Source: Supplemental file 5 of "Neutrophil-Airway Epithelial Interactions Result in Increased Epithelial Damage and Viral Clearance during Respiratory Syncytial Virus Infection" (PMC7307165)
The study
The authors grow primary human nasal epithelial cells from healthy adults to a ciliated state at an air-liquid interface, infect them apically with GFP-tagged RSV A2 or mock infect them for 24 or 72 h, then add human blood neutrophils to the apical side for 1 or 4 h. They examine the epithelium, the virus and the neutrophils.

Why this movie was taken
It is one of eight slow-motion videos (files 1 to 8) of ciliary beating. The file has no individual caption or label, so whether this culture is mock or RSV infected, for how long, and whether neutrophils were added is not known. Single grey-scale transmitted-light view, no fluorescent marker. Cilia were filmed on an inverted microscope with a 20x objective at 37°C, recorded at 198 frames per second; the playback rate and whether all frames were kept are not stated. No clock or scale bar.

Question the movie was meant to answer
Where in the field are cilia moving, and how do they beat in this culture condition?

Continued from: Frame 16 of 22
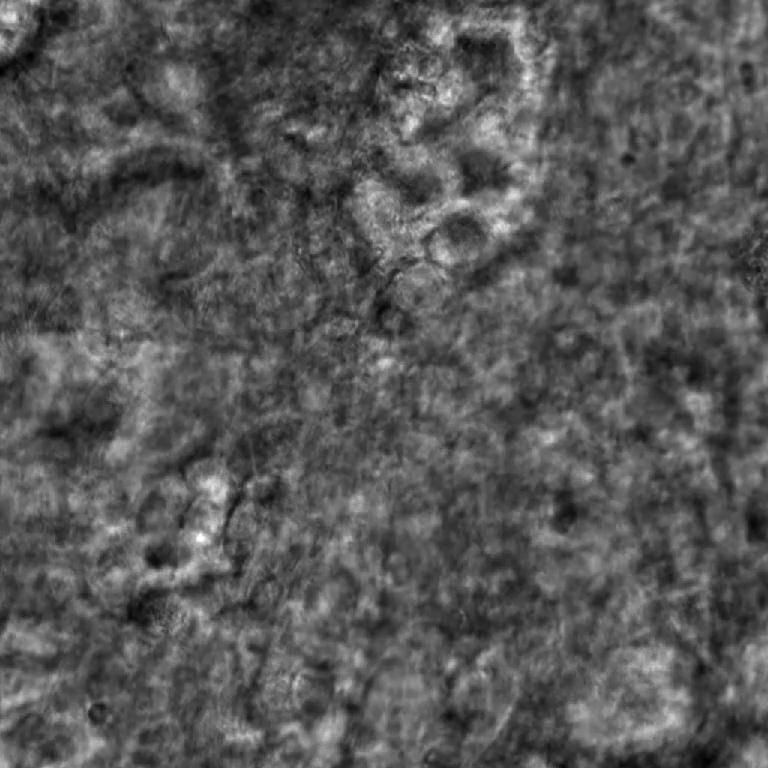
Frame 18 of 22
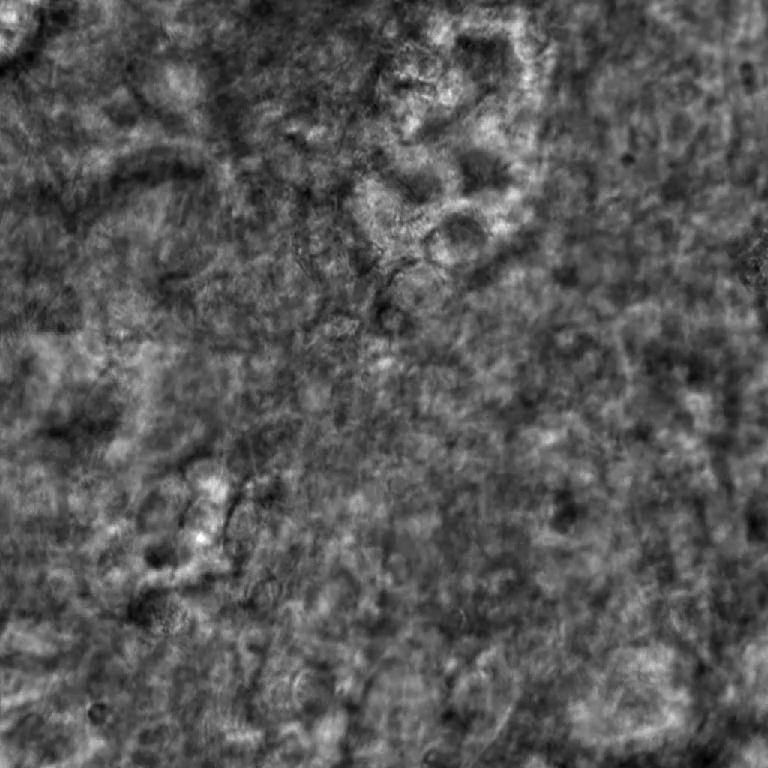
Cilia beside the lower cluster move through most of another beat. The oblique streaks weaken and the small rounded outline beyond the dark curved edge is easier to see, while the bright spot and dark pit hold still. The outline is therefore probably crossed by moving shafts and not reshaped. Compression does not explain the fading, because this patch is close again to its earlier weak-streak state while quiet parts of the sheet only drift slowly.

The stippled patch at the far margin of the sheet changes strongly as well. It has kept returning to similar states every three to four frames, so it is better supported as a ciliary tuft seen end-on. The straight line at the leaf-shaped patch keeps its position and angle, and the dark centre of one upper-cluster body stays nearly constant. The direction of the power stroke cannot be read from views only about a third of a beat apart.

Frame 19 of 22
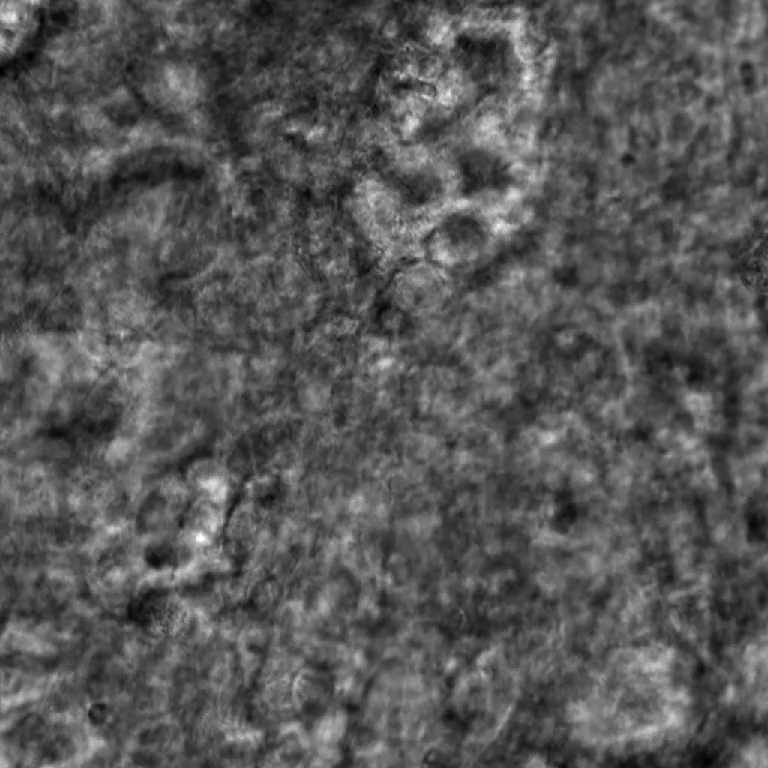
Cilia continue to beat at both clusters. The top of the upper cluster and the lower round body's margin change strongly, on a rhythm of about three frames, while the round bodies stay anchored. These margins are among the most active parts of the culture, so ciliated cells probably lie in or against the cluster, even though the dark centre of one body in it stays quiet.

At the lower cluster, the striated cap and the bright body beneath it reach the same part of their four-frame cycle as at frame 15. The small rounded outline beyond the dark curved edge softens, while the oblique streaks pass to another phase of their shorter cycle. The two changes need not keep step, because they may belong to different cells. The thin straight line at the leaf-shaped patch remains at the same place and angle, which again favours a fixed strand, a cell edge or a non-beating cilium.

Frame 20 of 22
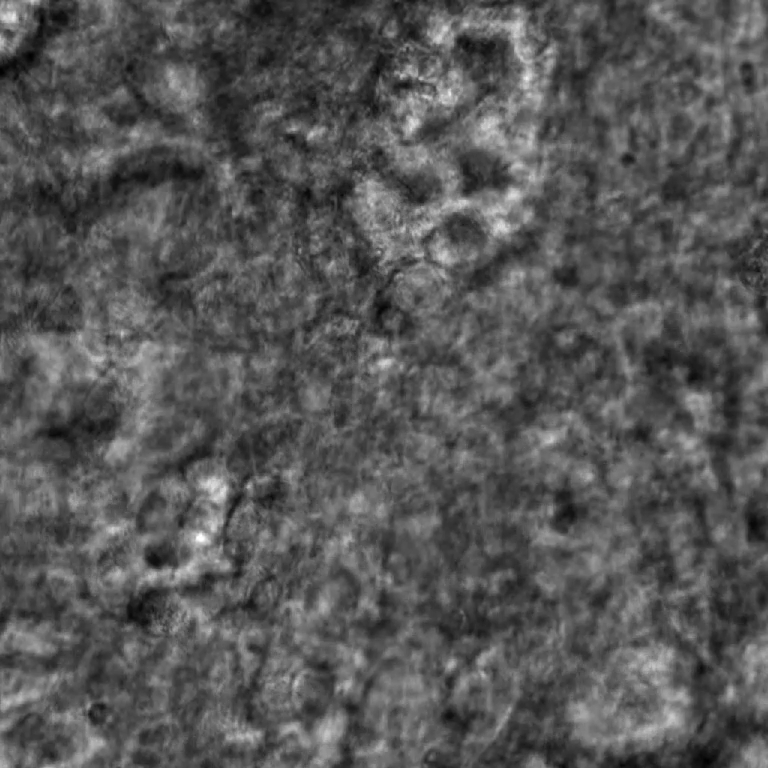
Cilia at the lower cluster produce one of their clearest changes at the dark curved edge, which looks thinner, with the grain beyond it rearranged, while the bright spot and dark pit hold position. Cilia bending across the cell margin would refract light differently there without moving the cell. The change is far larger than in the quiet parts of the sheet, so it is not general flicker.

The striated cap reaches the opposite part of its cycle, as it did four frames earlier, and the active surface as a whole is again nearest to its state three frames before. The thin bright arc on the rounded cell below the clusters brightens a little in place, consistent with cilia swinging over a fixed cell. The straight line at the leaf-shaped patch keeps its position and angle, so it still looks like a strand, a cell edge or a non-beating cilium. The quiet areas do not reveal the treatment.

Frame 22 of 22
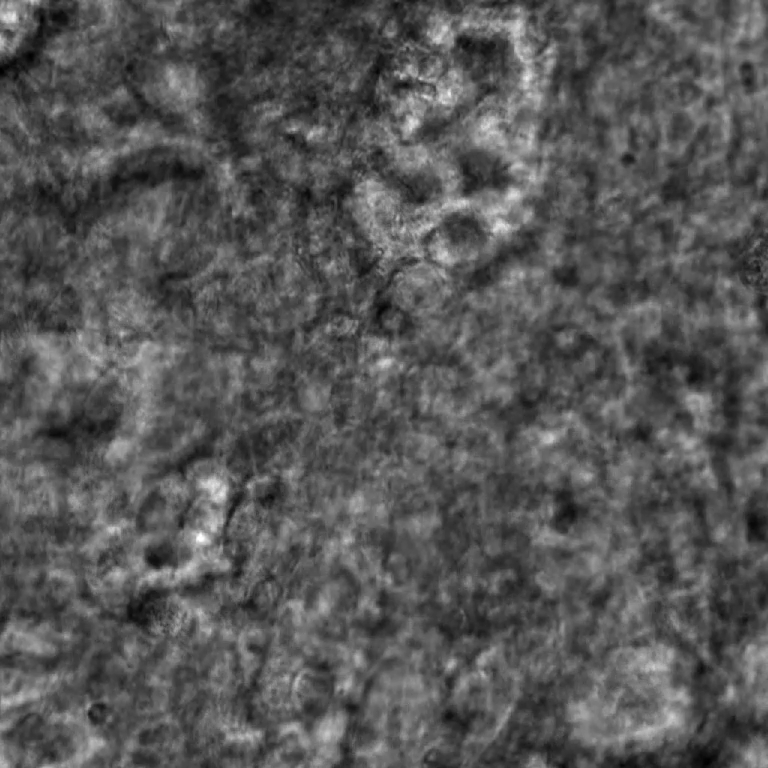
The cilia are still beating as the movie ends, over cells that have stayed anchored throughout. Beside the lower cluster the small rounded outline softens, the streaks are again close to their state three frames earlier, and the striated cap is partway through its slower cycle. The arc on the rounded cell below the clusters stays clear. The line at the leaf-shaped patch has not moved.

Across the movie, about half of the field repeats its pattern about every three frames, with some patches nearer four, so six or seven beats have passed in the faster patches and about five at the striated cap. Mucus may be carried along, but this rhythm needs beating cilia. Rates in beats per second stay unknown: keeping every recorded frame would imply about sixty, too fast for airway cilia, whereas ten to fifteen would make the movie about half a second long. Fine patterns shift in consistent local directions within many patches, but no direction is shared across the field. Treatment remains unresolved.

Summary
In a nasal epithelium, multiciliated cells drive mucus with dynein-powered cilia. Here cilia beat rhythmically in patches over about half of the field, while the cells beneath stay anchored from frame 1 to frame 22. In the active patches the fine surface pattern returns about every three frames, so each frame from 5 onwards resembles the one three before it more than its neighbour. Oblique streaks beside the lower cluster strengthen and weaken on this rhythm, the margins of the upper cluster beat among the most strongly, and the striated cap and the bright body beneath it repeat about every four frames. Quiet parts of the sheet show no such rhythm. Six or seven beats pass in the faster patches and about five at the cap. If every recorded frame had been kept, this would be about sixty beats per second, too fast for airway cilia, so frames were probably skipped. At ten to fifteen beats per second the movie would last about half a second. No cell visibly sheds or crawls.

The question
The movie shows where cilia move: around the lower cluster, on or over the capped body, at the top and lower margin of the upper cluster, on the rounded cell below, in a stippled patch at the far margin, and in many patches of the sheet between. The dark centre of one upper-cluster body, the broad dark arc and the sheet's far corner are quiet. How they beat is partly answered: the beat is regular, and its cycle differs between patches, from just under three to about four frames. Many patches shift their pattern in a consistent local direction, but no direction is shared across the field, and with only about three views per beat the power stroke cannot be identified. Beats per second cannot be given, because the kept frame interval is unknown. Five sibling recordings that were compared have cycles of about four to five frames. If all files were thinned alike, this culture beats somewhat faster than those, but none is labelled, so this cannot be tied to infection or neutrophils.

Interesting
The striated cap beats within a fixed outline, on a slower cycle than the streaks beside it. This suggests that the capped body is a ciliated epithelial cell and that close cells keep their own rhythm; confidence is moderate, because a neighbour's cilia could cross above it. Filming at higher magnification, then staining the same spot for acetylated tubulin and a neutrophil marker, would test this.

A thin straight line at the leaf-shaped patch keeps its place and angle in every frame while the surface around it flickers. It could be a mucus strand, a cell edge or a stiff cilium; I favour something not beating, with moderate confidence. Staining for acetylated tubulin and mucin, and filming before and after a gentle wash, would separate these.

The same laboratory found that RSV-infected nasal cultures beat at about 15 per second, and at about 13 half an hour after neutrophils were added to migrate across them (PMC7406857). A difference of that size would be too small to read from this one unlabelled movie. The original recordings with their frame times and treatment labels would allow the comparison.

